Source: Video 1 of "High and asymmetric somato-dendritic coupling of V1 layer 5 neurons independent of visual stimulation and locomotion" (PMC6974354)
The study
The authors use two-photon calcium imaging in awake, head-fixed adult mice, free to run on a treadmill, to compare activity in different compartments (soma, apical trunk, apical tuft) of single layer 5 neurons, in darkness or while drifting gratings are shown.

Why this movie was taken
It is an example of raw data from one neuron imaged at two depths almost simultaneously. Sparse neurons express the calcium sensor GCaMP6s (brighter when calcium rises) from a virus. Left: the two image planes, 170 µm apart in depth; upper, the trunk (blue circle); lower, the soma of the same neuron (red circle). Right: the GCaMP6s signal from each circle, blue for trunk and red for soma, as ∆F/F0 normalised to maximum. Each plane was acquired at 4.8 Hz. Trace scale bars: 10 s and 0.2 ∆F/F0. No clock or spatial scale bar is shown; the animal's state and visual stimulus in this clip are not stated.

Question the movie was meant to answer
How do calcium signals in the soma and in the trunk of the same neuron compare over time?

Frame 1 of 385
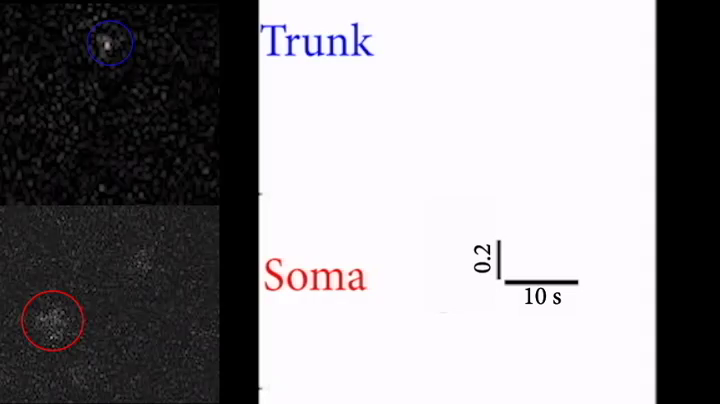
A layer 5 pyramidal neuron in visual cortex gathers basal input around its soma and distant input in its apical tuft near the brain surface, and the apical trunk joins the two. In other work, somatic sodium spikes travel back up the trunk and open voltage-gated calcium channels there, while the distal apical dendrite can fire its own calcium spikes, which may spread toward the soma and promote bursts. The two compartments could therefore be tightly coupled or partly independent. Imaging soma and trunk 170 µm apart almost simultaneously tests which holds in the awake animal. GCaMP6s reports calcium entry, not voltage, and its slow kinetics with 4.8 Hz sampling blur single spikes and hide which compartment leads by milliseconds.

At the start the neuron is probably near rest: the trunk, cut across, is a small weak spot, and the soma a broader, grainy, faint patch, as expected of a sensor that is dim at low calcium. A second faint patch beside the soma may be another sparsely labelled cell. The traces have barely begun, so one frame cannot prove quiescence or set a baseline; what matters next is whether calcium rises in both compartments together, and in proportion.

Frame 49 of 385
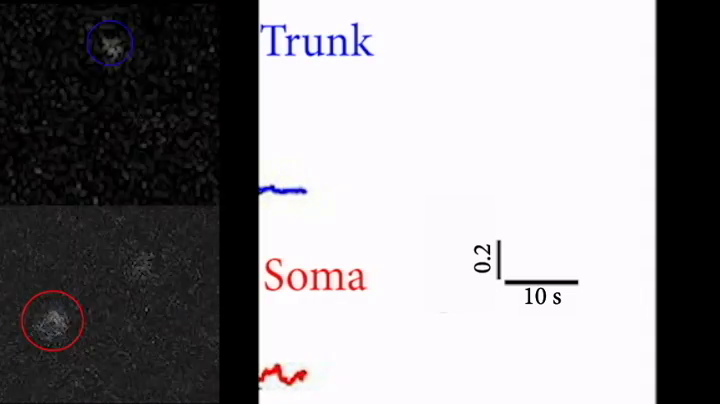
The neuron stays close to rest through roughly its first 6.5 s, by the trace's time bar, with no large calcium transient in either compartment. The trunk trace is almost flat, while the soma trace wavers by somewhat less than 0.1 of its maximum, rising and dipping over a second or two without the sharp rise and slow decay that a burst usually gives with GCaMP6s. This supports the earlier guess of near-rest and begins to set a baseline.

The somatic wavering could be calcium from a few isolated spikes that admit too little calcium in the trunk to detect. Light from the surrounding neuropil dims during the same dip, but by only about a fifth as much, so it cannot be the whole cause. Brain movement could contribute, because the soma sits slightly off its usual place in the plane from about 2 to 5 s, when the trace dips. It is not yet evidence of independent compartments: each trace is scaled to its own maximum, so a trunk with large later transients would look flatter now. A clear somatic transient is needed to test coupling.

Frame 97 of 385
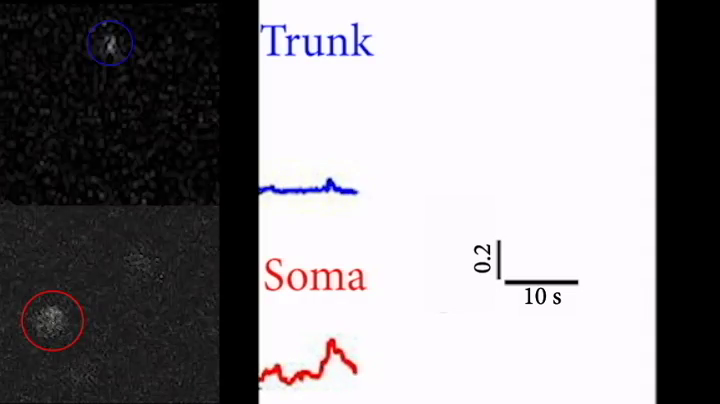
The neuron fires its first clear calcium transient, and the trunk joins only its abrupt part. Somatic calcium starts climbing about 8.4 s into the trace and gains about 0.09 of its maximum over a second, while the trunk shows no clear rise. Near 9.7 s the soma then jumps by a further 0.08 or so within one sample, and the trunk jumps by about 0.06 in the same sample. By the end of this interval, 3-4 s later, the soma has lost most of its rise, the fast rise and slow fall expected of GCaMP6s after a short group of spikes. The neighbouring faint patch does not brighten with them, which argues against a field-wide artefact.

A likely sequence is scattered somatic spikes first, then a few packed closely together that travel back up the trunk and open calcium channels there. The soma's earlier rise fits this but does not prove direction, because a weak trunk signal may be lost in noise. The trunk falls back within about a second, perhaps because a thin process clears calcium faster. Separate normalisation prevents comparing absolute calcium, so larger events must test whether the two scale together.

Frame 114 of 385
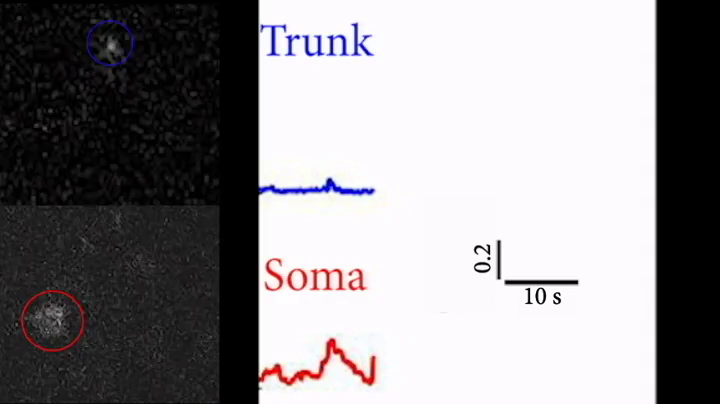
The neuron finishes recovering from its first event, then starts a second, more abrupt one at the soma. Somatic calcium keeps falling until about 15.4 s, so the full decay takes about 5 s. It then climbs by about 0.14 of its maximum within a single sample, whereas the first event crept up for a second before its smaller jump of 0.08. Such a steep onset suggests several spikes packed closely together, probably a burst, rather than spikes spread over a second. The soma brightens while the neighbouring patch does not, which argues against a field-wide artefact.

The trunk has barely left baseline at this instant. Spikes invade a trunk within milliseconds, so a true delay this long is unlikely; the trunk signal may be too small to see on its own scale, or its plane may have been sampled just before the spikes. The next second or two will show whether the trunk joins.

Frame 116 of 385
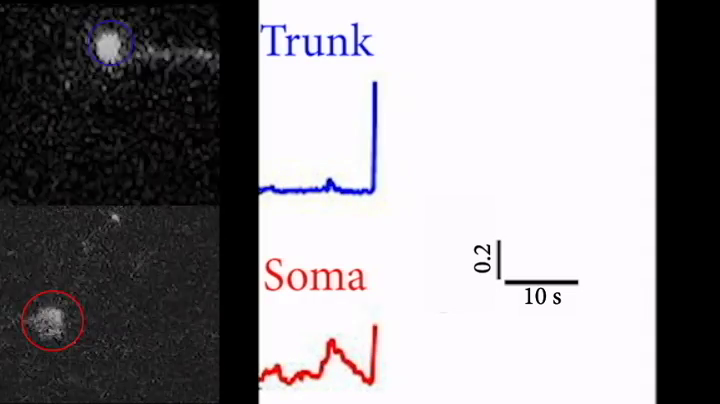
The trunk joins the second event almost at once and far more strongly than in the first. Within the next sample of each plane its calcium jumps by about 0.55 of its maximum, while the soma reaches about 0.3 above its pre-event level. The trunk's apparent lateness was therefore probably a sampling effect.

The two compartments do not scale equally: compared with the first event's peaks, the soma is so far only about 1.7 times larger, the trunk about nine times. Closely packed back-propagating spikes could recruit trunk calcium channels supralinearly; in slices of mouse visual cortex, layer 5 neurons add a dendritic calcium response once somatic spikes come faster than about 90 Hz (PMC4358988). GCaMP6s nonlinearity could also exaggerate the difference. Both may still be rising.

A thin process beside the trunk lights up along its length, probably an oblique dendrite, suggesting that calcium entry extends into side branches. A small spot away from the soma also brightens; it may be another dendrite of this neuron, but its origin is unclear.

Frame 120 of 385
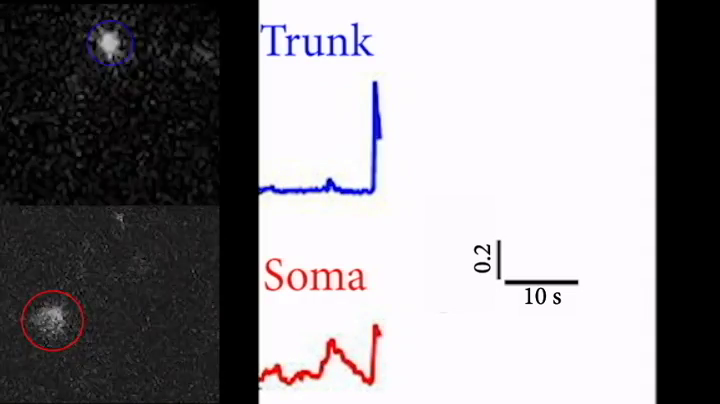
The burst-like calcium entry has stopped and both compartments are recovering, the trunk much faster than the soma. Neither rises beyond the previous frame, so that was already the peak, not a point on a continuing climb as I allowed. Over about 0.6 s the trunk loses roughly half its rise, from about 0.55 to 0.28 of its maximum, while the soma keeps about 85% of its own. The input was therefore probably brief, without a sustained calcium plateau in the trunk.

The trunk, with more membrane per volume, probably pumps calcium out faster; in the soma, a few further spikes could also slow the decay. The presumed oblique dendrite fades faster still, losing about two-thirds of its rise, as rapid clearance in a thin process would predict, though a slight focus shift could contribute. The compartments thus share the event's onset but not its decay, a difference that does not by itself imply independent electrical activity.

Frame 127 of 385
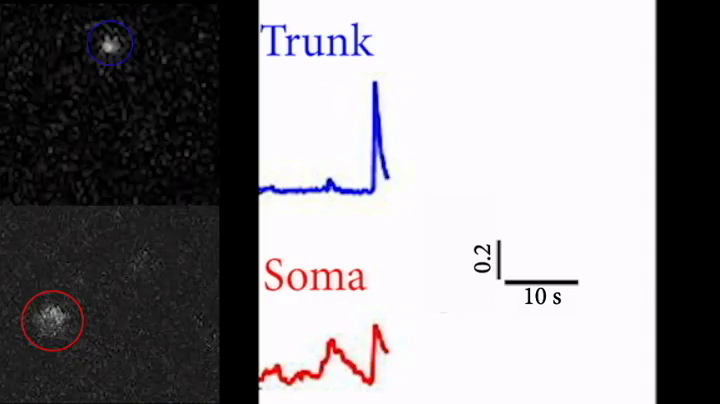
The neuron keeps clearing the calcium from its burst-like event, and the trunk is nearly done while the soma is only about halfway. In about another second the trunk falls from roughly 0.28 to 0.06 of its maximum, about the peak of its first event, while the soma still holds just over half its rise. The lit trunk looks smaller only because its dim edges sink into noise.

Neither trace climbs again, so there is no sign of a second burst or a prolonged plateau. The soma now falls somewhat faster than just after its peak, which would fit a few extra spikes ending early, but noise could explain it. Its greater volume relative to membrane probably accounts for much of the slow recovery.

The small spot away from the soma fades almost to background at a pace closer to the trunk's. That favours a thin dendrite of this neuron, though drift out of focus remains possible.

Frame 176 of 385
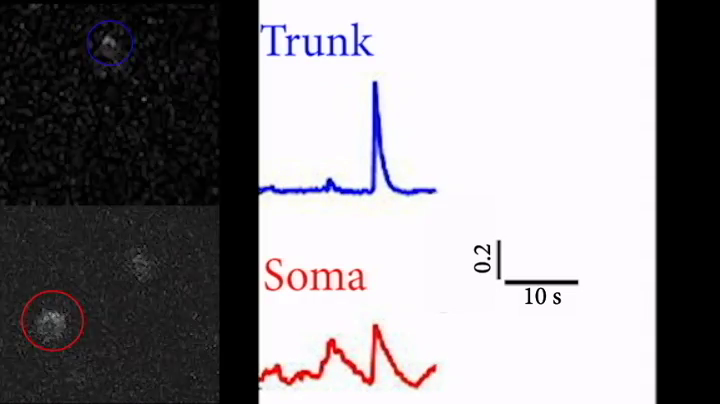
The neuron finishes clearing its burst calcium, and then somatic calcium drifts up again without a detectable trunk response. The trunk is back at baseline about 3 s after its peak, whereas the soma takes between 5 and 6 s. Neither shows a secondary peak on the way down, which supports one brief episode of entry followed by slower somatic clearance.

From about 21.5 s the soma climbs by roughly 0.1 of its maximum over nearly 3 s, while the trunk stays flat. A few scattered spikes could do this if each admits too little trunk calcium to see, much as during the slow start of the first event.

The neighbouring patch, quiet during both earlier events, has a clear transient of its own here: it rises within about a second from 22 s, peaks near 23 s and has begun to fall while the soma still climbs. Different time courses make a separate cell likely and a shared focus shift an unlikely sole cause. Light from the surrounding neuropil also rises, but by less than a tenth of the somatic change. The two cells may share input or a change in the animal's state; the flat trunk is not proof of soma-only spiking.

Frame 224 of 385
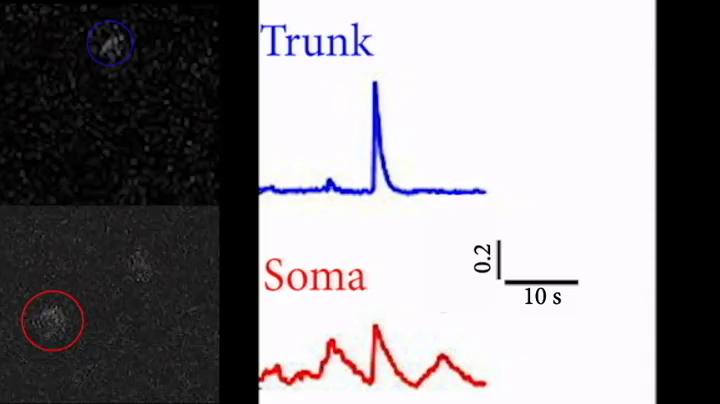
The neuron completes a third somatic calcium event that the trunk does not detectably share. Somatic calcium peaks near 25.3 s at about 0.15 of its maximum above its starting level, after climbing for nearly 4 s, then returns to baseline over 5-6 s while the trunk stays flat. The rise clearly exceeds the early wavering.

The soma reaches roughly four-fifths of its first-event height, and a trunk response in the same proportion would have stood well clear of the trunk's noise. The difference lies in the time course: the trunk joined the first event at its one-sample jump, not during the slow climb before it, and the third event has only a slow climb. Scattered spikes could explain this. Slow somatic clearance lets their calcium add up, whereas the trunk may remove each small entry before the next.

The neighbouring patch has dimmed to near baseline by about 26 s, and its fall began while the soma was still rising, so the two do not share one artefact. The soma also keeps its place in the plane. Depth movement of the soma alone remains possible, and soma-only spiking is not proven.

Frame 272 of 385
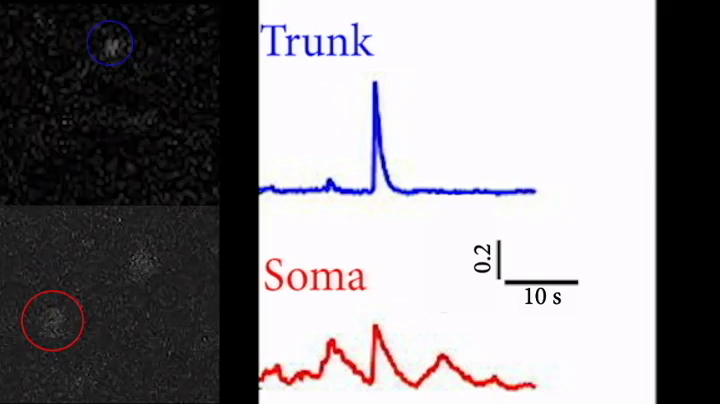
The neuron is close to rest for about 7 s, with no burst-like calcium entry in either compartment. The trunk stays flat. The soma shows one bump near 32.4 s, only about 0.04 of its maximum, then settles at or just below its earlier low points. A stray spike or two could cause the bump, but so could small movement or background change.

After the bump, somatic calcium fluctuates by only about 0.01-0.02 of its maximum. These residual ripples rise and fall with the light of the surrounding neuropil and are about the size that light would add, so they need no spikes. The early wavering of nearly 0.1 is too large for that source, so sparse spiking or movement explains it better. Bleaching could account for the slightly lower level.

The neighbouring patch is faint for most of this time, then brightens at the end while the circled soma stays dim. This again favours a separate cell with its own activity, although movement could affect the two unequally.

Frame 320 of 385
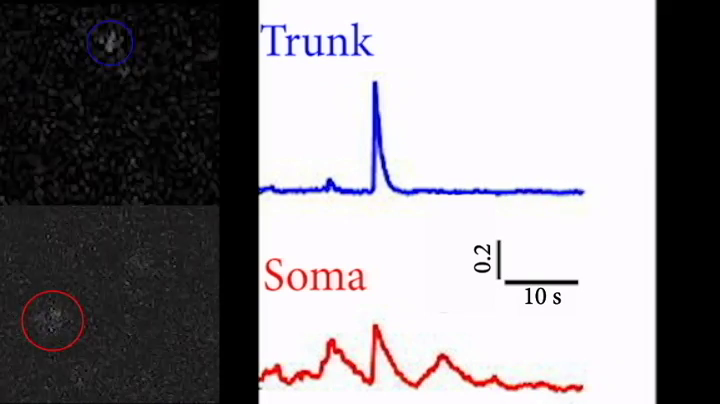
The neuron stays at rest for another 6.6 s or so, to about 44.6 s, with no resolvable calcium event in either compartment. The trunk trace is flat and somatic calcium wavers by only about 0.02 of its maximum, so any spikes were probably too few to detect. This is shared silence: it fits coupled compartments, but without a somatic event it cannot test the coupling. The trunk remains visible in its plane, so its flat trace is unlikely to come from losing the dendrite from focus.

The faint background in both planes has now risen and fallen together about every 7-8 s since the start, and it rises again from about 43.5 s. In other work, visual cortex neuropil responds to gratings more reliably than single cells do (PMC5519560), so this may be the surrounding network answering a repeated stimulus, although stray stimulus light or a slow internal rhythm would look similar. The neuron's earlier calcium rises fell mostly in the bright phases, yet the bright phase from about 36 to 40 s passed without a response from it.

The neighbouring patch fades over about 2-3 s, a decay plausible for GCaMP6s, while the circled soma's trace barely changes, as expected of a separate cell.

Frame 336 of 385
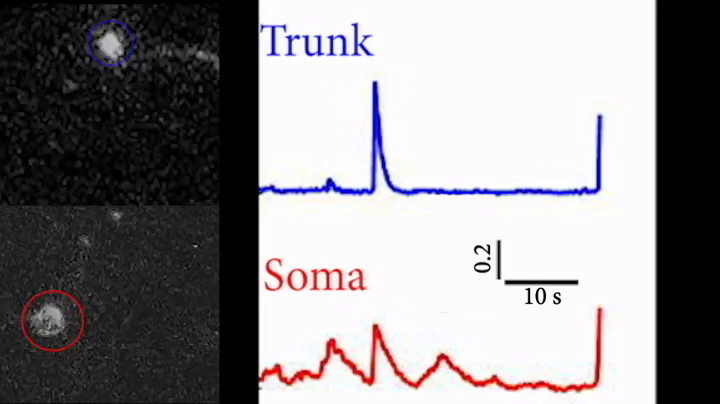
The neuron breaks about 2 s of further silence with a second burst-like event, and soma and trunk take part together. The soma starts first by one sample, gaining about 0.12 of its maximum while the trunk is still flat. In the next sample, near 46.8 s, both have jumped, each to about 0.4 of its maximum. The first burst began in the same order. Somatic spikes travelling up the trunk would fit, but sampling the trunk plane just before the spikes and the soma plane just after would give the same pattern, so the frames do not show which compartment led. A dendritic calcium spike could add to the trunk signal. The background in both planes is near the top of its slow cycle, as at the first burst, so the neuron may be answering the same rhythmic drive.

The soma already exceeds its earlier burst rise of about 0.3, while the trunk is still below its earlier 0.55. If the trunk does not climb further, trunk calcium is not a fixed function of somatic calcium even between bursts; both may still be rising.

The presumed oblique dendrite lights up again, as do the small spot away from the soma and a second one between it and the soma. Recurrence with this neuron's bursts strengthens the view that these are its own dendrites. The neighbouring patch stays dim, arguing against a field-wide artefact.

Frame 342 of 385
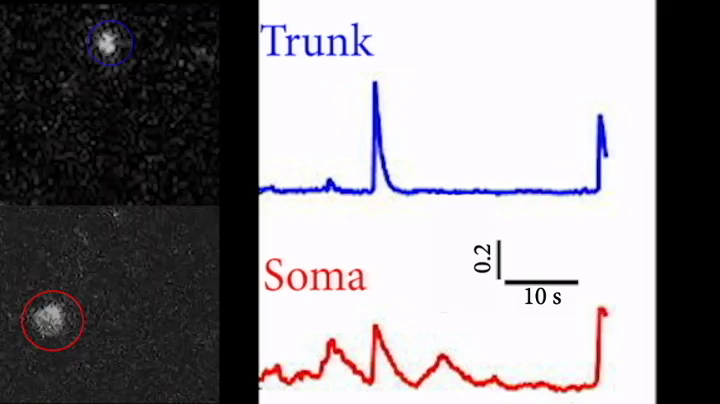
The second burst-like calcium entry has ended, and the compartments recover as they did after the first, the trunk ahead of the soma. Over about 0.8 s the trunk falls from roughly 0.4 to 0.19 of its maximum, while the soma holds its peak for about half a second and still keeps about 90% of its rise. The presumed oblique dendrite loses about two-thirds of its rise and the small spot dims. This repetition supports faster clearance in thinner processes, though a few extra spikes could also prolong the somatic peak.

The trunk climbed no further, so compared with the first burst the soma rose about a third more and the trunk about 30% less. The presumed oblique dendrite also peaked about 30% lower, so the reduction is not confined to the trunk circle. A peak missed between samples probably cannot explain all of this, since after either burst the trunk lost no more than about a fifth in its first sample. The onset is therefore shared while relative amplitude varies, perhaps because spike timing or local dendritic input changes how strongly dendritic calcium channels open, although a small focus shift in that plane remains possible.

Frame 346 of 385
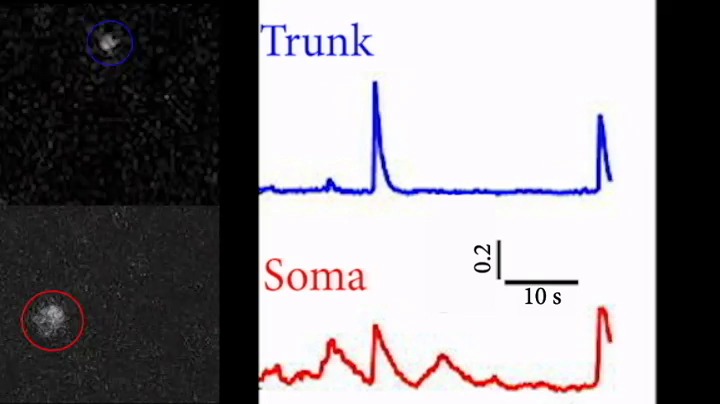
The neuron keeps clearing calcium from its second burst with no sign of new entry, and the soma has now left its slow phase. In about 0.6 s the trunk falls from roughly 0.18 to 0.06 of its maximum, about 15% of its rise, and the small spot away from the soma sinks almost into noise. The soma drops from about 90% to about 60% of its rise, steeper than at the same stage after the first burst.

A hold followed by a quick fall fits a few extra somatic spikes that then stopped. Sensor saturation is a less likely cause, because this soma's signal evidently goes higher elsewhere in the recording. Both compartments speed up their fall together, and the background dims at the same time, so a slight focus shift or the end of the background's bright phase could contribute a little. The trunk still leads the recovery, as expected if thinner processes clear calcium faster.

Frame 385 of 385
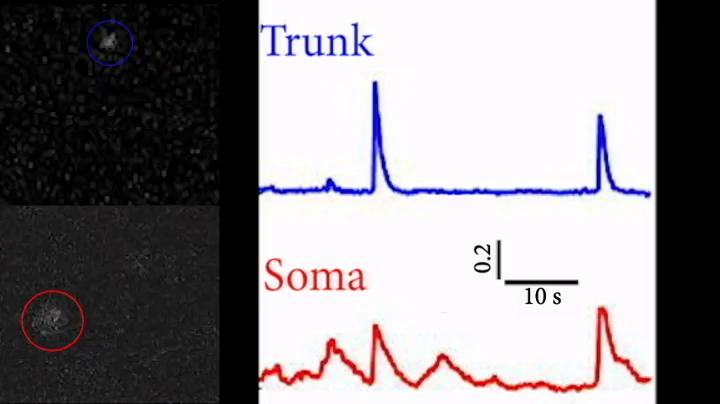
The neuron finishes clearing calcium from its second burst, but the soma does so in steps. The trunk reaches baseline about 3 s after its peak, as before, while somatic calcium falls to about 35% of its rise, stalls there for a second or slightly more, then declines to just above its pre-burst level by about 54 s. A few late spikes could cause the stall, each adding too little trunk calcium to detect, although depth movement in the somatic plane could do so too; sideways movement is an unlikely cause, because the soma keeps its place.

The neighbouring patch stays faint to the end, so its light is an unlikely cause of the stall. It was also dim in the burst itself, as expected of a separate cell.

Over the clip, every clear trunk transient accompanies a somatic one, and the trunk joins when somatic calcium jumps within a sample or two: weakly with the small jump of the first event, strongly with the two bursts. Slow somatic climbs produce little or no detectable trunk calcium. That fits coupled compartments with nonlinear trunk calcium entry, but two bursts in one neuron cannot exclude partial independence.

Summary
Back-propagating spikes and dendritic calcium channels can link the soma of a layer 5 neuron to its apical trunk; GCaMP6s reports the resulting calcium entry, not voltage. Here the neuron is mostly quiet, with a few brief events. From about 8.4 s somatic calcium creeps up, then jumps, reaching nearly 0.2 of its maximum near 10 s; the trunk joins only the jump, by 0.06. Near 16 s an abrupt, probably burst-like event raises the soma by 0.3 and the trunk by 0.55, and a probable oblique dendrite lights up. The trunk recovers in about 3 s, the soma in 5-6 s. A slow somatic rise of about 0.15, peaking near 25 s, has no detectable trunk partner. Apart from a tiny somatic bump near 32 s, both compartments then stay near rest until 46.8 s, when a second abrupt event raises each by about 0.4. The trunk again clears calcium first, while the soma recovers in steps until the clip ends near 54 s.

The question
Calcium in soma and trunk is tightly but unequally linked. Each of the three clear trunk transients coincides with a somatic one (peaks near frames 72, 116 and 336), and no resolvable trunk transient occurs alone. The reverse does not hold: the slow somatic event in frames 157-224 lacks a detectable trunk partner, and amplitudes do not scale in fixed proportion. The trunk responds when somatic calcium jumps within a sample or two, not when it creeps up. In both bursts the soma brightens one sample before the trunk, which the order of sampling the planes could produce. Different decays (frames 120-127 and 342-346) probably reflect clearance more than separate electrical activity. The movie answers partly. It is one neuron with few events, separately normalised traces and sampling too slow to show which compartment leads. It cannot separate back-propagating spikes from dendritic calcium spikes, and it does not show the tuft.

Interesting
1. Trunk gain varies between bursts: in the second, the soma rises about a third more, the trunk and the probable oblique dendrite about 30% less (frames 116, 336). Spike timing, dendritic input or inhibition may set dendritic calcium entry. Moderately sure of the difference, unsure of the cause; focus may contribute. Test: faster imaging with somatic recording, evoking identical bursts with and without dendritic inhibition.

2. The faint background in both planes brightens about every 7-8 s, and this neuron's calcium rises, including both bursts, fall mostly in those bright phases. Fairly sure of the rhythm, less sure of the link with so few events. It may be neuropil answering a repeated grating, which in other work is more reliable than single cells (PMC5519560), or stray stimulus light. Test: align the recording to the stimulus log and repeat in darkness.

3. The slow somatic rise near 25 s may reflect scattered spikes whose trunk calcium is cleared before it adds up. Moderate to low confidence: neuropil light is more than ten times too small to explain it, and the neighbouring patch peaks and falls about 2 s earlier, but depth movement of the soma remains possible. Test: cell-attached recording during imaging, with a calcium-insensitive reference fluorophore.

